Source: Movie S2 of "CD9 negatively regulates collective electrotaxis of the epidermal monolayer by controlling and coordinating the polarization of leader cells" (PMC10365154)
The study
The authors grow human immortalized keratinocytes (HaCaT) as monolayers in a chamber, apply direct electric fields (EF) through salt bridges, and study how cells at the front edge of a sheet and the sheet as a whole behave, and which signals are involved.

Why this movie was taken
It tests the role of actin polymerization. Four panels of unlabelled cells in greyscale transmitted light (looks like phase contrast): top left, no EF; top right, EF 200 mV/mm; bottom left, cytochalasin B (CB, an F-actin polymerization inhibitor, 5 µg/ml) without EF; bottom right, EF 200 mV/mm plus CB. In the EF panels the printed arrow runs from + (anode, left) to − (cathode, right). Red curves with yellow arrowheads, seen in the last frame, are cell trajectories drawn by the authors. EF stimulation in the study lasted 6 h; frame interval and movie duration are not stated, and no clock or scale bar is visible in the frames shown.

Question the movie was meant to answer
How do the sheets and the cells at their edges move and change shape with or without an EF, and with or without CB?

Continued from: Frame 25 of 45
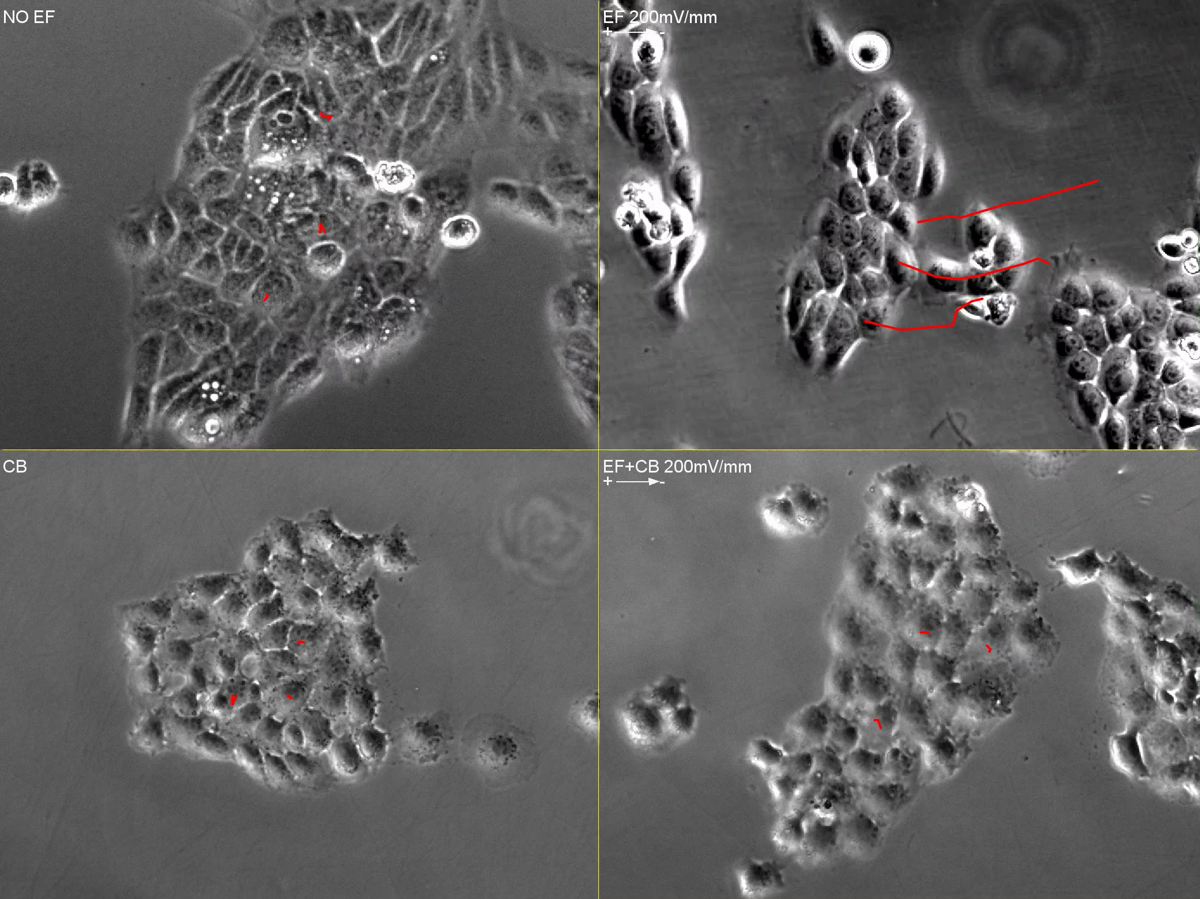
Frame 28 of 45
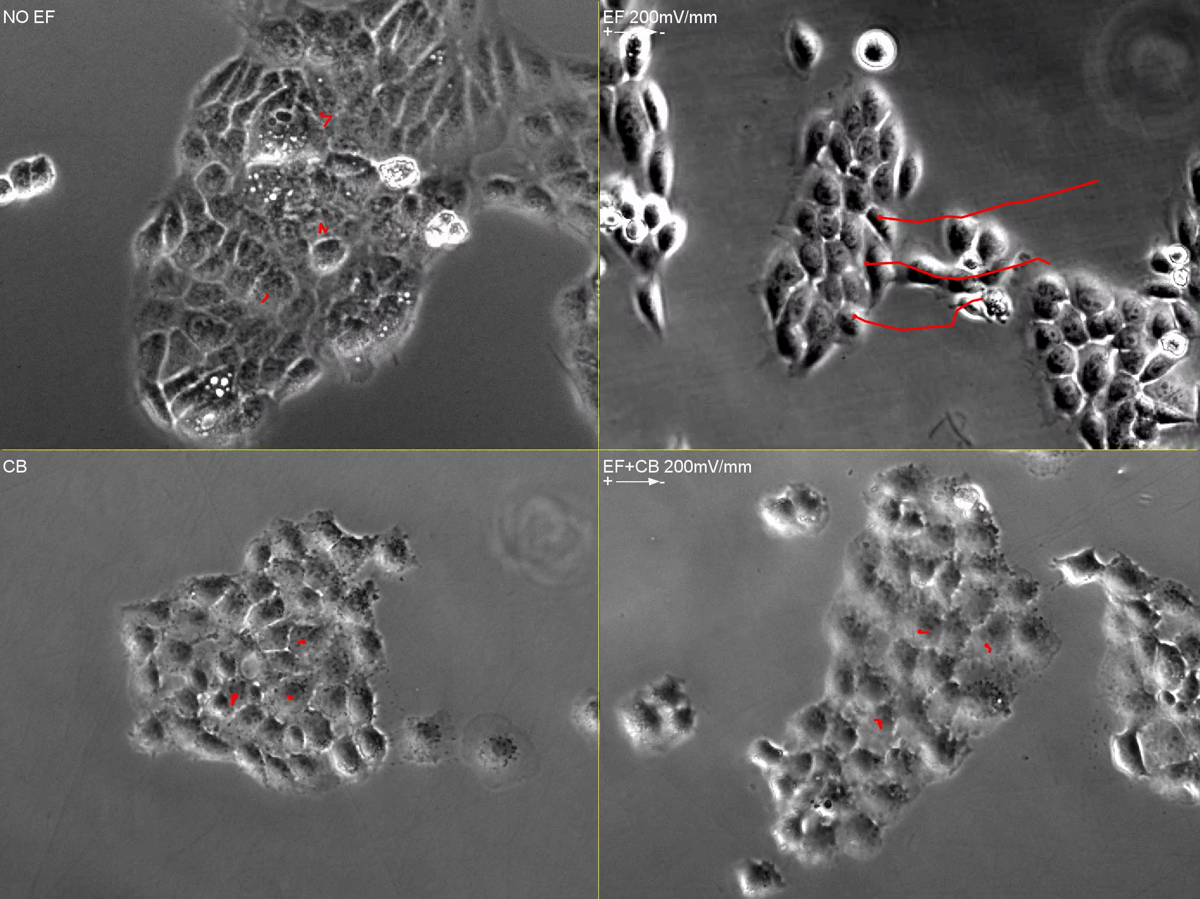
The field-exposed keratinocytes keep migrating toward the anode, and the lagging group re-establishes contact by stretching. Its front cell draws out into a thin arm that again touches the central island's rear, while its vacuole-filled cell barely moves, so the arm probably bears tension between advancing and anchored cells. The central island still advances as a unit behind short, pointed lamellipodia. Its enclosed cell stays nearly in place as a small dark body, so the neighbours that were ahead of it now lie around and behind it.

In the pair above the island, the fully rounded cell has stopped drifting, while its spread neighbour continues anodally. Rounding probably costs it the adhesions needed for traction, so the field does not simply push cells along. In the smaller island, the blebbed cells give way to clustered smooth, small ones, favouring division over death.

Without a field, a marginal round cell divides and the lower corner process retracts, with no sheet travel. Both cytochalasin colonies hold position and extend no lamellipodia, but two cells at the drug-only margin now dome up strongly.

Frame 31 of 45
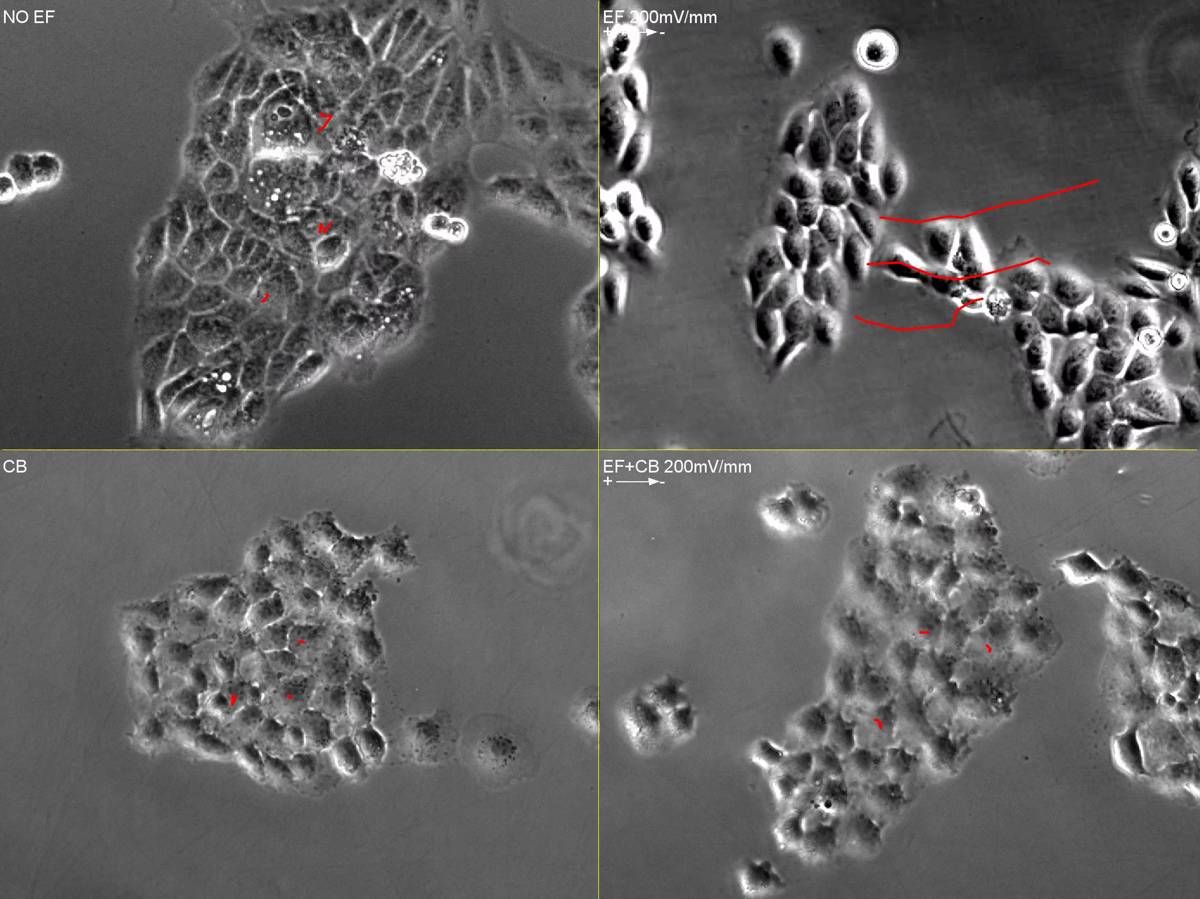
The field-exposed keratinocytes keep migrating toward the anode, and group cohesion seems to decide which rounded cells travel. Round cells within the cathodal colony advance with their spread neighbours, whereas the isolated round cell above the central island stays put as its spread companion moves on. Neighbours probably carry weakly adherent cells through remaining junctions, which fits my view that rounding costs a lone cell its traction. The cell enclosed by the central island is not carried: it keeps its place as a dark core and now lies near the island's rear, so its neighbours have probably exchanged contacts to pass it.

The vacuole-filled cell again hardly moves, and the cathodal colony's front catches up to it. The lagging group's arm shortens into a blunter front cell close behind the island's rear, with no clear sign of a firm link. Thin lamellipodia persist on the anodal margin the authors mark.

Without a field, the marginal division resolves into two smooth daughters, and the long-granular round cell swells into larger blebs, which favours death; the lower corner narrows again, without sheet travel. Both cytochalasin colonies hold position as their cells slowly dome.

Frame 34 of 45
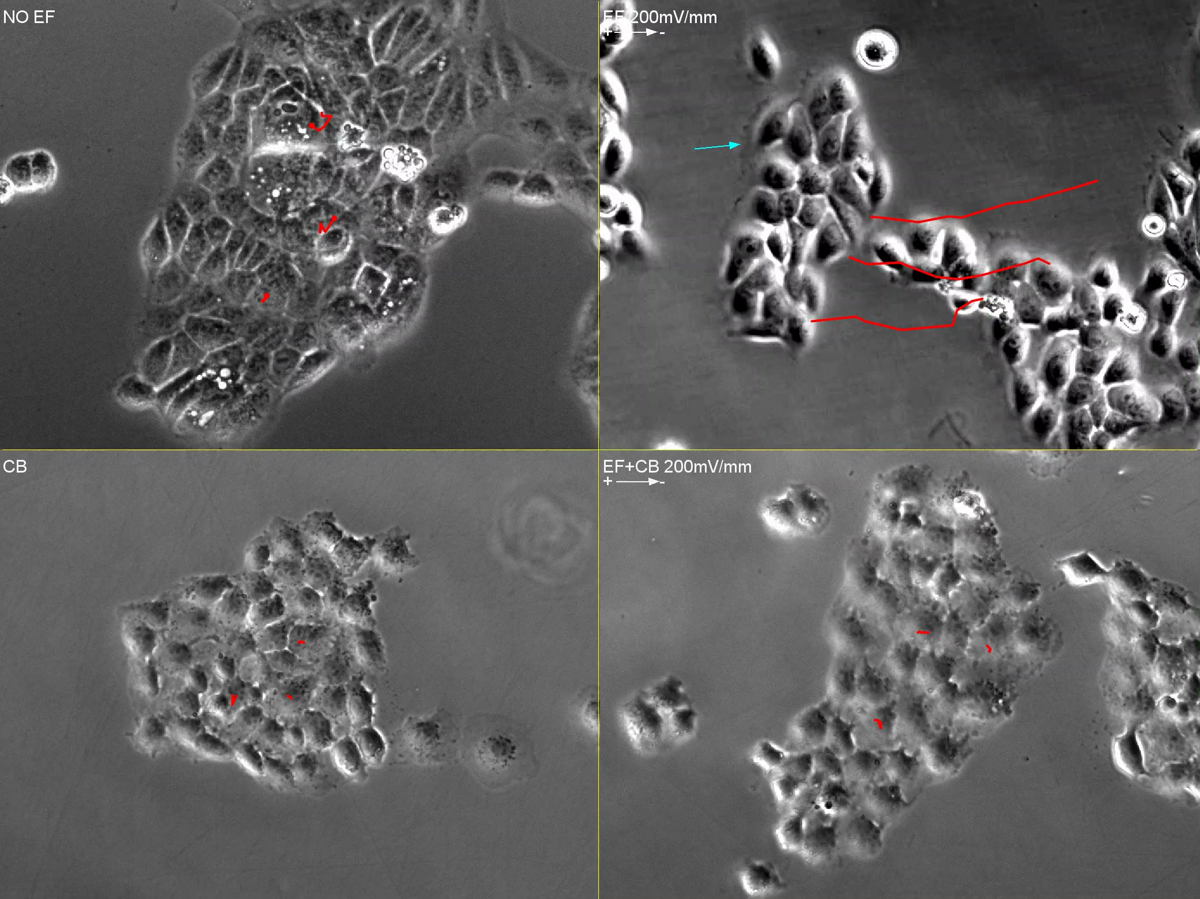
The field-exposed keratinocytes keep migrating toward the anode, and the island's outline remodels as it travels. Its lowest edge cell, which was slanted at the corner, swings round to lie along the field axis as a taut, spiky lower border, probably because its neighbours pull it while its adhesions resist. Ragged lamellipodia again edge the anodal margin the authors mark. At the rear, the enclosed cell has reached the last row: its dark core sits in a bright cleft beside the trailing edge cell, close to where it stood when the front first met it.

The lagging group follows close behind, its front cell more compact, and the cathodal colony now crowds against its rear. The vacuole-filled cell, caught between them, turns irregular and elongated but hardly moves. Above, the spread cell again advances while its round neighbour stays, so single cells can respond, but only when spread.

Without a field, the pointed corner gives way to a rounded cell bulging outward, and one marginal daughter flattens. The blebbed cell stays blebbed, making death more likely than division. The sheet does not travel.

Both cytochalasin colonies hold position; slow doming continues without lamellipodia.

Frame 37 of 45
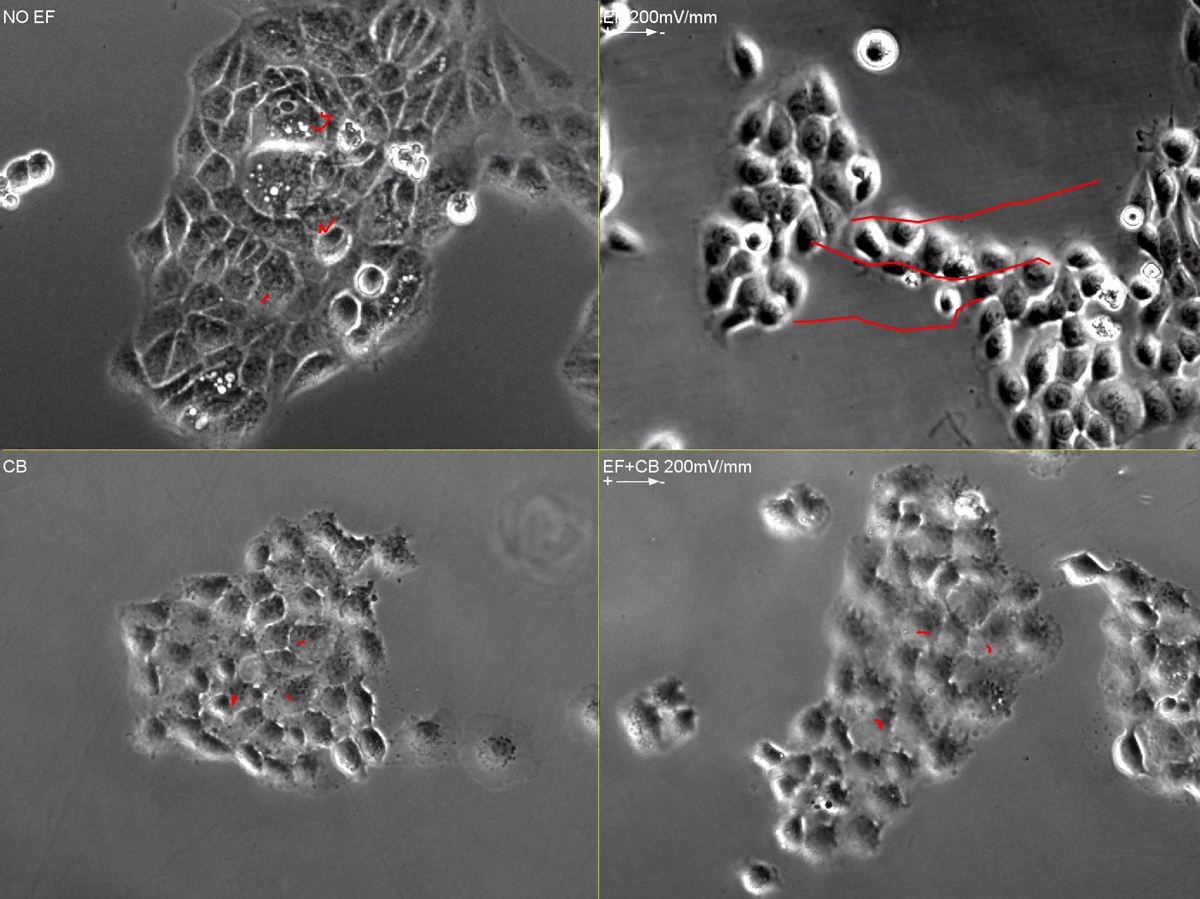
The field-exposed keratinocytes keep migrating toward the anode, and the sheet carries one rounding cell along while leaving another behind. A cell in the lower central island rounds up brightly, probably for mitosis, yet stays within the advancing group, unlike the lone round cell above, which again stays put while its spread neighbour moves on. At the island's rear, the bright round cell beside the trailing edge cell is probably the one the front enclosed earlier; it stays nearly in place as the island slides past, so it does not share the group's traction. The island's taut lower border shortens as its edge cell gives way to a slimmer corner, probably by releasing adhesions.

The lagging group now runs continuous with the cathodal colony. The vacuole-filled cell is no longer recognizable where the colony front arrived, so it may have detached or been overrun. A second blebbed cell appears in that colony, from division or damage. Its upper cell rounds, leaving fine spikes that are probably retraction fibres.

Without a field, two neighbouring cells round up and the bulging corner cell flattens again, without sheet travel. Both cytochalasin colonies hold position, their cells still slowly doming.

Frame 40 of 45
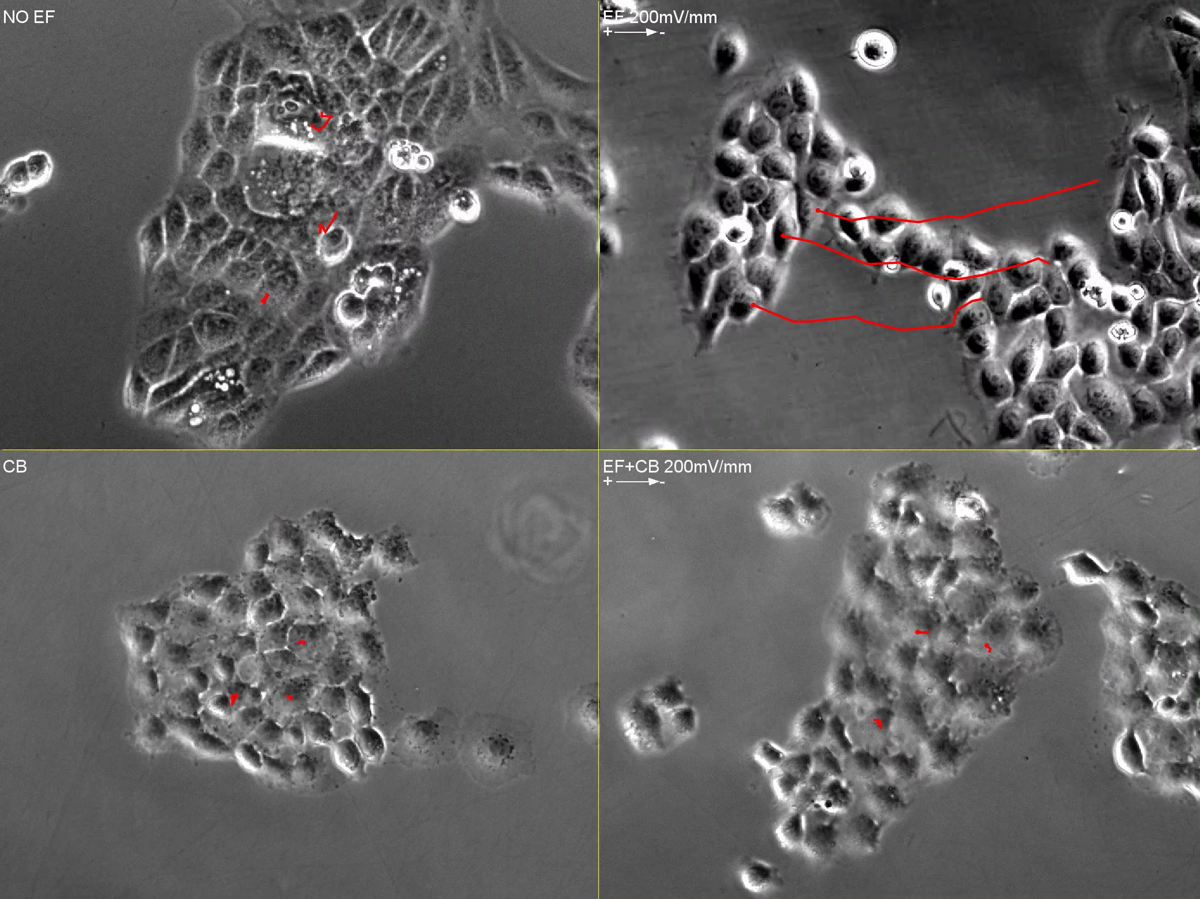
The field-exposed keratinocytes keep migrating toward the anode, with front, rear and tracked cells of the central island advancing by similar amounts past a fixed substrate mark. Its rounded cell still travels with the group, without visible division, while the lone round cell above stays put and its spread neighbour moves on. The bright round cell at the rear also moves much less than its neighbours, and it now bulges from the cathodal margin with the trailing edge cell folded beside it, probably held only by that last contact. The lowest corner cell draws into a point across the field, perhaps stretched between the moving island and a remaining adhesion.

The lagging group's front cell narrows, then becomes more compact close behind the island. In the cathodal colony, a blebbed cell fails to advance with its neighbours, so it is probably dying or detaching.

Without a field, one of the two rounded cells divides, and the lower corner and adjoining margin withdraw slightly, without sheet travel. Both cytochalasin colonies hold position, with no lamellipodia.

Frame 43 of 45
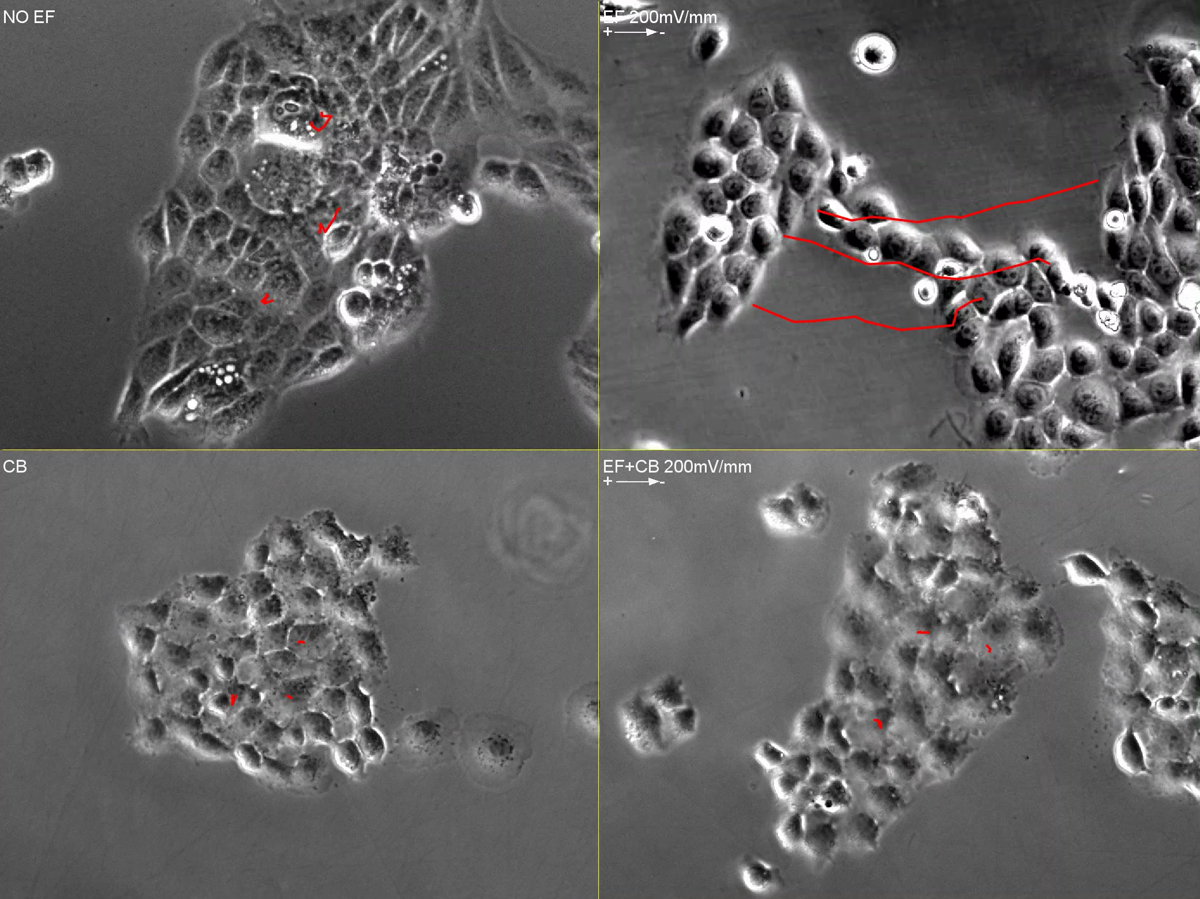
The field-exposed keratinocytes keep migrating toward the anode, and the central island sheds connections as it advances. Its lowest corner cell withdraws the point that lay across the field and becomes blunt, probably because its last adhesion there released. At the rear, the trailing edge cell parts from the bright round cell, respreads and follows the island, leaving the round cell outside the cathodal margin. That cell was probably met at the front, enclosed and passed by the whole island while it hardly moved. The rounded cell inside the island still travels with the group, and the lone round cell above still stays put. The lagging group's front cell stretches and brightens close behind the island.

In the cathodal colony, the upper cell briefly extends a ragged anodal lamellipodium, then lengthens across the field. The blebbed cells there now advance with their neighbours, so my earlier case for detachment is weaker.

Without a field, a blebbed cell breaks up into granules, which favours death, and the lower corner re-extends a narrow process without sheet travel. Both cytochalasin colonies hold position and extend no lamellipodia.

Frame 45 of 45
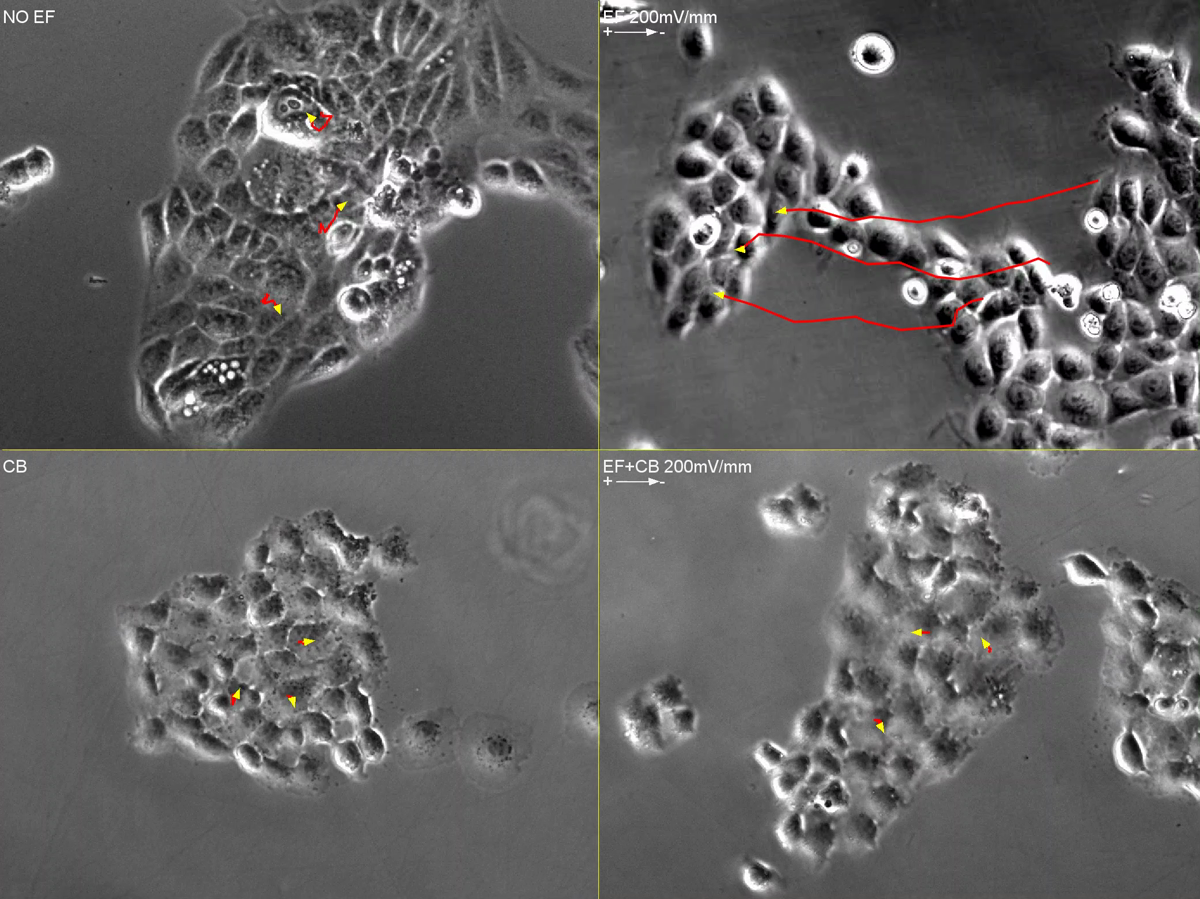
The field-exposed keratinocytes finish still migrating toward the anode as a coupled group. The completed tracks of three central-island cells run nearly parallel and cover broadly similar distances, roughly eight cell widths. The island's rounded cell keeps travelling with it, while the round cell left behind at its rear stays in place, and the lone round cell above hardly moves as its spread neighbour advances. In the cathodal colony, the upper cell shortens, swings away from its across-field orientation and extends a ragged anodal lamellipodium, probably renewed actin assembly on that side. The lagging group's front cell becomes compact again close behind the island.

Without a field, the lower corner withdraws its narrow process; its cells still change shape, but their short tracks, under about one cell width across, diverge.

Both cytochalasin colonies remain joined and spread, with tiny displacements lacking a shared direction, though their cells are now more domed than at the start. Actin assembly is therefore probably needed for this migration, but because the drug suppresses movement with or without a field, the movie cannot show whether cells still sense the field's direction.

